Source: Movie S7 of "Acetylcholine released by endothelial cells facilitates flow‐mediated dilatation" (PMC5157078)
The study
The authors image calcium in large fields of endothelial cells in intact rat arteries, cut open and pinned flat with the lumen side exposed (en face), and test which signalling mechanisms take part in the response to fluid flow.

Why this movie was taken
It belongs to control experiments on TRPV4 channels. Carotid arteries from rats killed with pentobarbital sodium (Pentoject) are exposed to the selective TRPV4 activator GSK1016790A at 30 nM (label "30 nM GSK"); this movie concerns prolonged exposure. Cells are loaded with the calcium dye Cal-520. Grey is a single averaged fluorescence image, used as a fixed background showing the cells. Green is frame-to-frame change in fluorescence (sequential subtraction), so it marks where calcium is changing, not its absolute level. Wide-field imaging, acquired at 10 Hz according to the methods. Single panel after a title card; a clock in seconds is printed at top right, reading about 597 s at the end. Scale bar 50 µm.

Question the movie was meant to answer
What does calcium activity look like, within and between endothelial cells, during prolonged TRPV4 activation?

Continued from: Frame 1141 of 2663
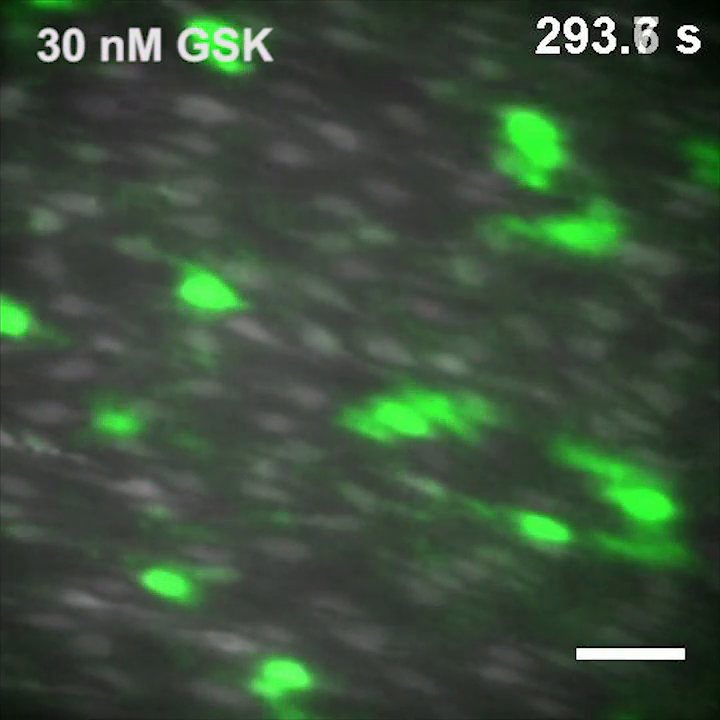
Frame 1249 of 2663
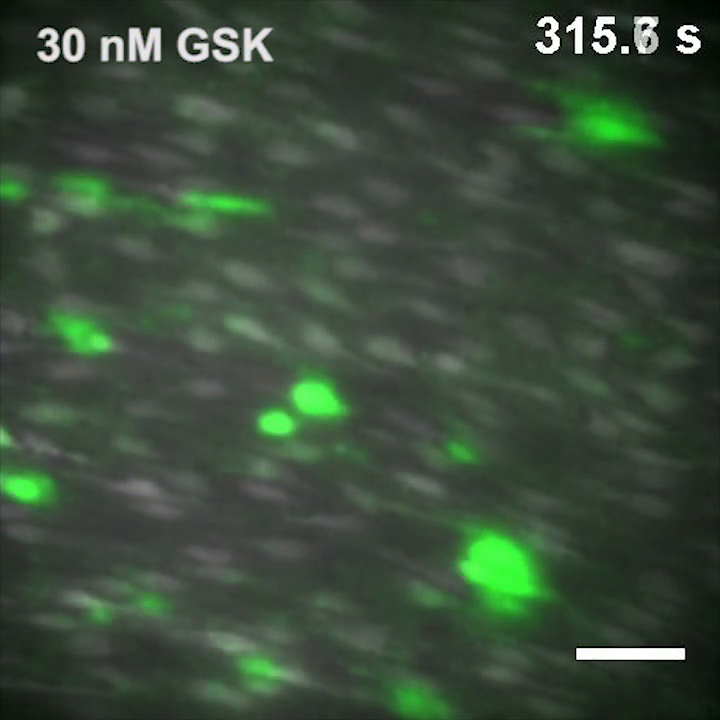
The endothelium falls into its deepest lull since waves became widespread, then rebuilds, with TRPV4 activator present throughout. The two arms of the broken wave each run on for about 50–65 µm in 4 s and reach the edge of the view, still separate. From about 298 to 311 s only one to three strong fronts are present at a time, and most of the sheet between them is losing signal. Sustained channel opening alone would not switch activity off like this; after the very broad burst near 290 s, many cells have probably just fired and must clear calcium, refill stores or let IP3 receptors recover.

Two responses give a sense of that recovery. A front starts beside the broken wave's track at about 298 s and runs back against its direction for roughly 70 µm in 5 s, so flanking rows stayed excitable. Cells the wave itself crossed at 291–295 s fire again at 312–315 s, about 20 s later, as a new front retraces their row in the same direction.

Recovery is regional: elsewhere one renewed front covers about 100 µm from 308.6 to 315.6 s, near 14 µm/s, and another grows into a large group. The dips so far, near 234, 265, 284 and 301 s, are unevenly spaced, so they give little evidence of a common clock.

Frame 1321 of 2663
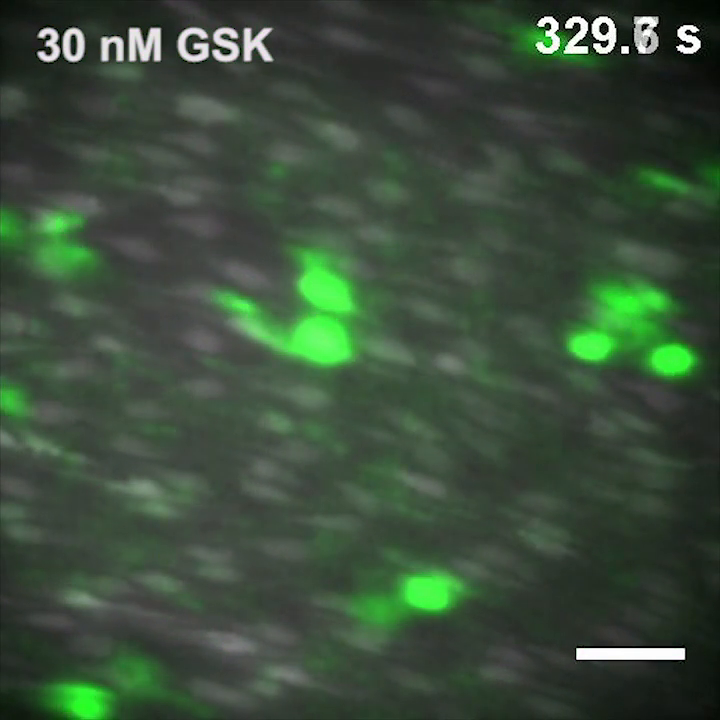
The endothelium goes quiet in its middle by 317.6 s, but waves continue around the outer parts of the view, so this is a shift of activity rather than another sheet-wide lull. One outer front grows from a thin streak into a large patch at 319.6 s and runs on to the edge.

Activity re-enters the middle as a weak wave that is re-amplified. A front enters near one edge at about 316.6 s, dwindles to a faint patch at 321.6–322.6 s, then strengthens into a compact pair of cells at 324.6 s, probably because IP3 receptors boosted a nearly failed signal. That pair therefore looks like the continuation of an arriving wave and not a new starting site.

At 326.6 s the wave sheds a return front. One branch goes on, slows and swells across adjacent rows by 329.6 s, while the other runs back toward the edge for about 65 µm and fades into diffuse patches. The return front takes rows beside those just crossed, so cells only tens of micrometres apart can differ in readiness; store content, refractory state or coupling could each explain that.

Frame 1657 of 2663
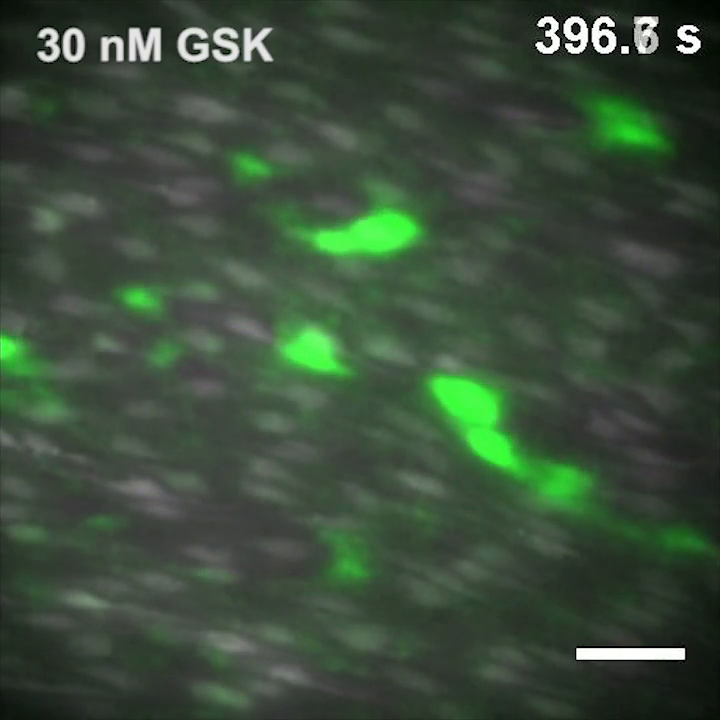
The endothelium's calcium activity declines in uneven steps but keeps recovering. At 331.6 s chains of active cells still cross much of the middle of the sheet, and another return front leaves there. Activity then thins; from about 346 s only a few fronts remain, and by 360.6 s the sheet is almost silent. Between about 365 and 391 s four to eight strong patches are usually present again, and at 395.6 s a larger burst follows.

The waves that remain can still be long. One covers about 150 µm from 346.6 to 354.6 s, near 19 µm/s, growing as it goes, and the chain of touching cells at 396.6 s belongs to a front that entered from the edge about 4 s earlier and is moving along the cells near 18 µm/s. Relay between cells is therefore preserved, and what has become rarer is mainly the starting of waves.

Full recovery after near-silence argues against irreversible loss of TRPV4 or of store release. Partial channel desensitization or incompletely refilled stores could make triggers rarer, and cells between waves might also hold raised calcium. The pauses are irregular in length, so a shared rhythm is unlikely.

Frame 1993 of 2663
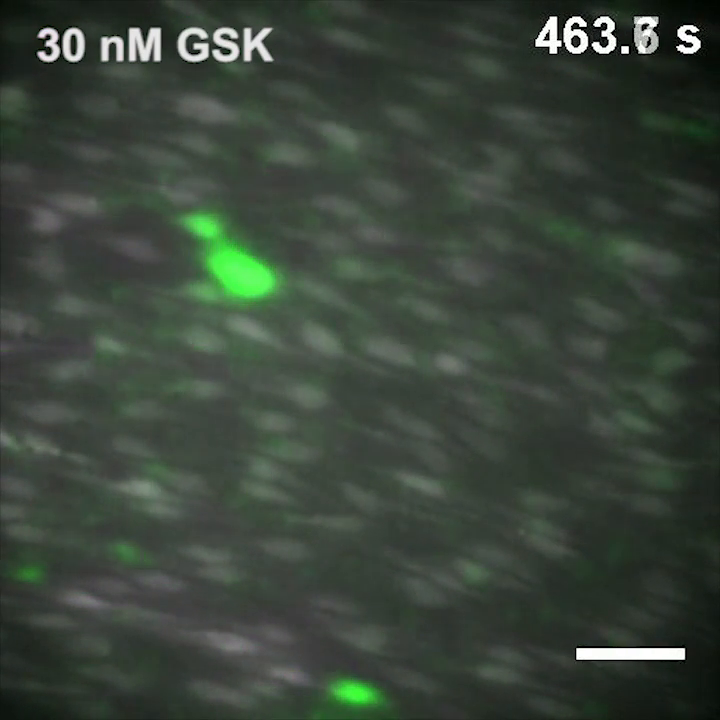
The endothelium starts waves less often, but the waves still spread through several cells. The burst at 396.6 s is not a single flash: multicellular fronts continue to about 406 s, and another runs more than 100 µm from about 409 to 418 s. Near-silence follows from about 421 to 427 s, and then waves resume one or a few at a time.

Some of these sparse waves show relay clearly. One covers about 105 µm from 428.6 to 436.6 s, near 13 µm/s. Another sheds a return front at 437.6 s, which runs back about 80 µm near 20 µm/s while the original goes on. At 443.6 s a compact patch splits into two fronts: one reaches the edge after about 80 µm, the other goes roughly 100 µm the opposite way. About a third of events in the later part of this interval still extend beyond 60 µm, so coupling is largely kept while initiation falls.

The surviving surges are still intense, so dye loss alone is an unlikely cause of the decline. Fewer cells probably reach the trigger for store release, perhaps because TRPV4 desensitizes, stores refill incompletely, or sustained calcium inhibits IP3 receptors; steadily raised calcium would not show here.

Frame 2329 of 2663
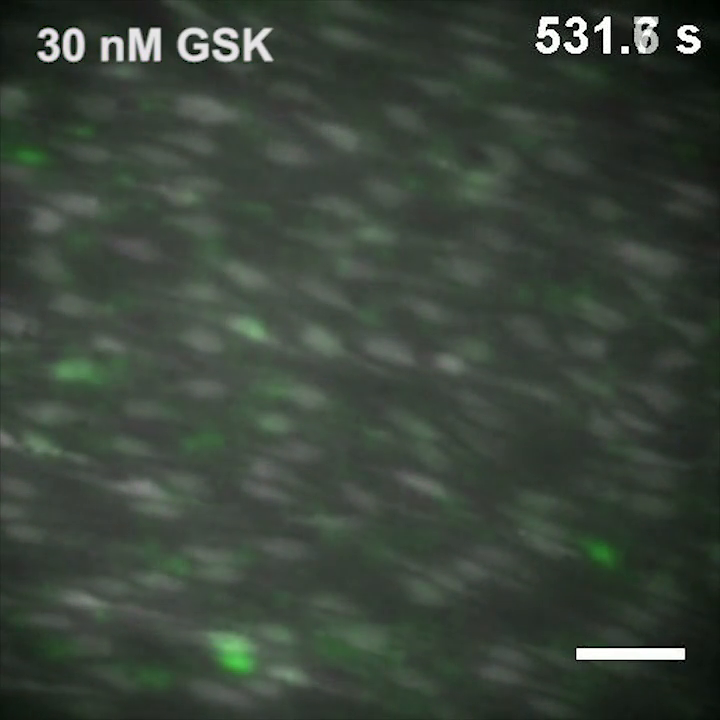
The endothelium's waves become rare and then nearly stop, with TRPV4 activator still present. Waves continue until about 474 s: the front seen at 463.6 s runs on and sheds a return front at about 468 s, and at 471–474 s a site in a quieter region sends fronts both ways, about 65 µm apart at 473.6 s. From 476 to about 496 s the sheet is then almost silent, the quietest stretch since waves began.

Relay is not lost with initiation. At 497.6 s a front enters from the edge and travels about 120 µm in 7 s, near 17 µm/s; a second, inner surge runs about 65 µm in 4 s, and another passes along one row for roughly 120 µm between 510 and 519 s. When a wave does start, cells can therefore still carry it at the earlier speed. Rarer triggering, perhaps from weaker TRPV4 entry or poorly filled stores, explains this better than uncoupled cells.

By 531.6 s several cells show only weak, cell-sized changes. These may be TRPV4 entry that no longer recruits full store release, or fading surges caught late. One neighbourhood near the edge is active at 463.6, 508.6 and 531.6 s, within about 60 µm, and may hold more excitable cells, though three sightings are few.

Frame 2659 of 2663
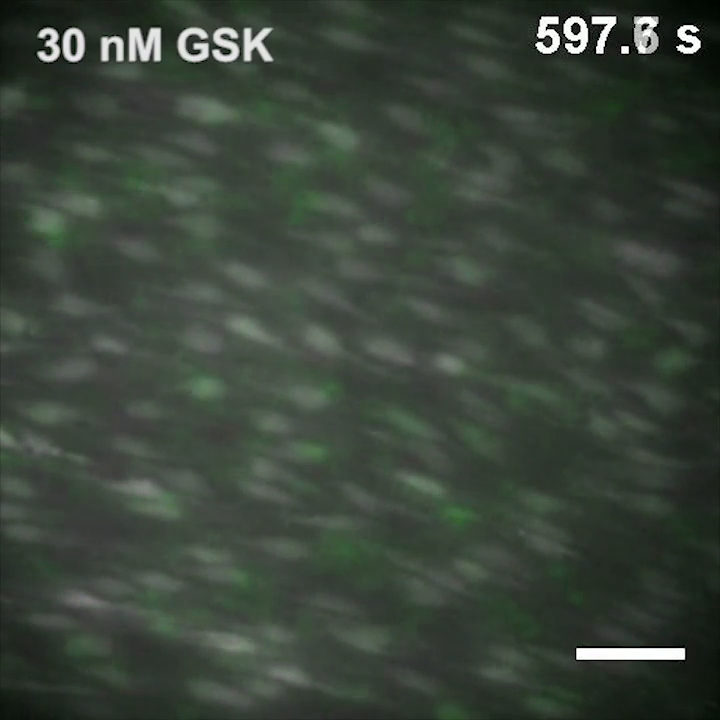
The endothelium ends the recording with weak, scattered calcium changes, although the TRPV4 activator is still labelled as present. Most active patches are faint and no larger than a cell. Strong surges are few and last only a second or two: a pair at the edge of the view at 537.6–538.6 s and single cells, as at 576.6 and 592.6 s. None extends beyond about 35–40 µm within the view, so waves between cells have ended here.

Individual cells may still respond repeatedly, but the strongest events lie in different places, which gives little support to the earlier idea of a favoured neighbourhood.

Continued TRPV4 entry too weak to trigger full store release could explain this state, through channel desensitization, depleted stores or inhibited IP3 receptors. In other work TRPV4 density at the surface falls within 20 min of this activator, partly under the control of store calcium (PMC6351496), though whether removal is fast enough to act here is unknown. The faintest changes may be noise. The fading of waves does not show that cells returned to rest: no sheet-wide fall in signal accompanies it, so they could be holding a raised plateau.

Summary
Carotid endothelial cells answer TRPV4 opening in three stages: a slow calcium rise across the sheet, travelling waves, then fading of the waves. They are almost quiet until the drug label appears (by 113 s). From about 130 s nearly the whole sheet gains signal, and short fronts appear from about 152 s. From about 164 s waves run both ways along the cells' long axis at roughly 10–25 µm/s, many through several neighbours; by 228 s they have swept about four-fifths or more of the sheet. Each passage raises calcium in 2–3 s and is followed by about 10–12 s of decline. Activity peaks near 290 s. After about 345 s waves start less often, with near-silences and rebounds, yet those that start still spread, the last at about 519 s; afterwards only brief, cell-sized changes remain. TRPV4 entry probably drives the slow rise and triggers IP3-receptor release that makes the waves. That was shown in rat mesenteric endothelium by removing calcium, emptying stores and blocking IP3 receptors (PMC6692577), but no blocker was used here. Vessel tone is not measured here.

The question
During prolonged TRPV4 activation, calcium activity begins as a slow, shared rise with local events, becomes waves within and between cells, then subsides as initiation fails before spread does. Onset is shown by frame 463; the first waves between frames 463 and 799; waves within and between cells are clearest in frames 901–1141; rarer but still multicellular waves in frames 1657–2271; and cell-sized events after about frame 2330. Cell borders are not labelled, so short fronts cannot be assigned firmly to one cell or several. Absolute calcium level is not shown, and the mechanism of spread is not tested.

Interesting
1. Waves take curved, multicellular forms, fragment and send fronts backward. The large crescent advances at about 25 µm/s, then splits near 293 s into two fronts; return fronts leave advancing waves, as at 326 and 437 s, along neighbouring rows. Regeneration within cells with uneven coupling or readiness could explain this. The shapes are clear, the cause uncertain. Test by blocking gap junctions, degrading ATP with apyrase, or emptying stores.

2. Activity falls repeatedly, near 234, 265, 284, 301, 360 and 424 s, while the drug remains. The spacing is irregular, and repeat firing at one place varies widely, though some cells fire again after about 20 s. This fits local recovery of stores or IP3 receptors better than a shared clock; confidence is moderate. Test with single-cell traces at the full 10 Hz, compared with shuffled event times.

3. Wave starts become rare while wave length and speed are largely kept until about 519 s, despite continued drug. TRPV4 desensitization or removal from the surface, poor store filling, or a sustained calcium plateau could be responsible; cell injury is also possible. The decline is certain, its cause unknown. Test with absolute fluorescence (F/F0), late acetylcholine to probe stores, a TRPV4 antagonist, and a viability dye.

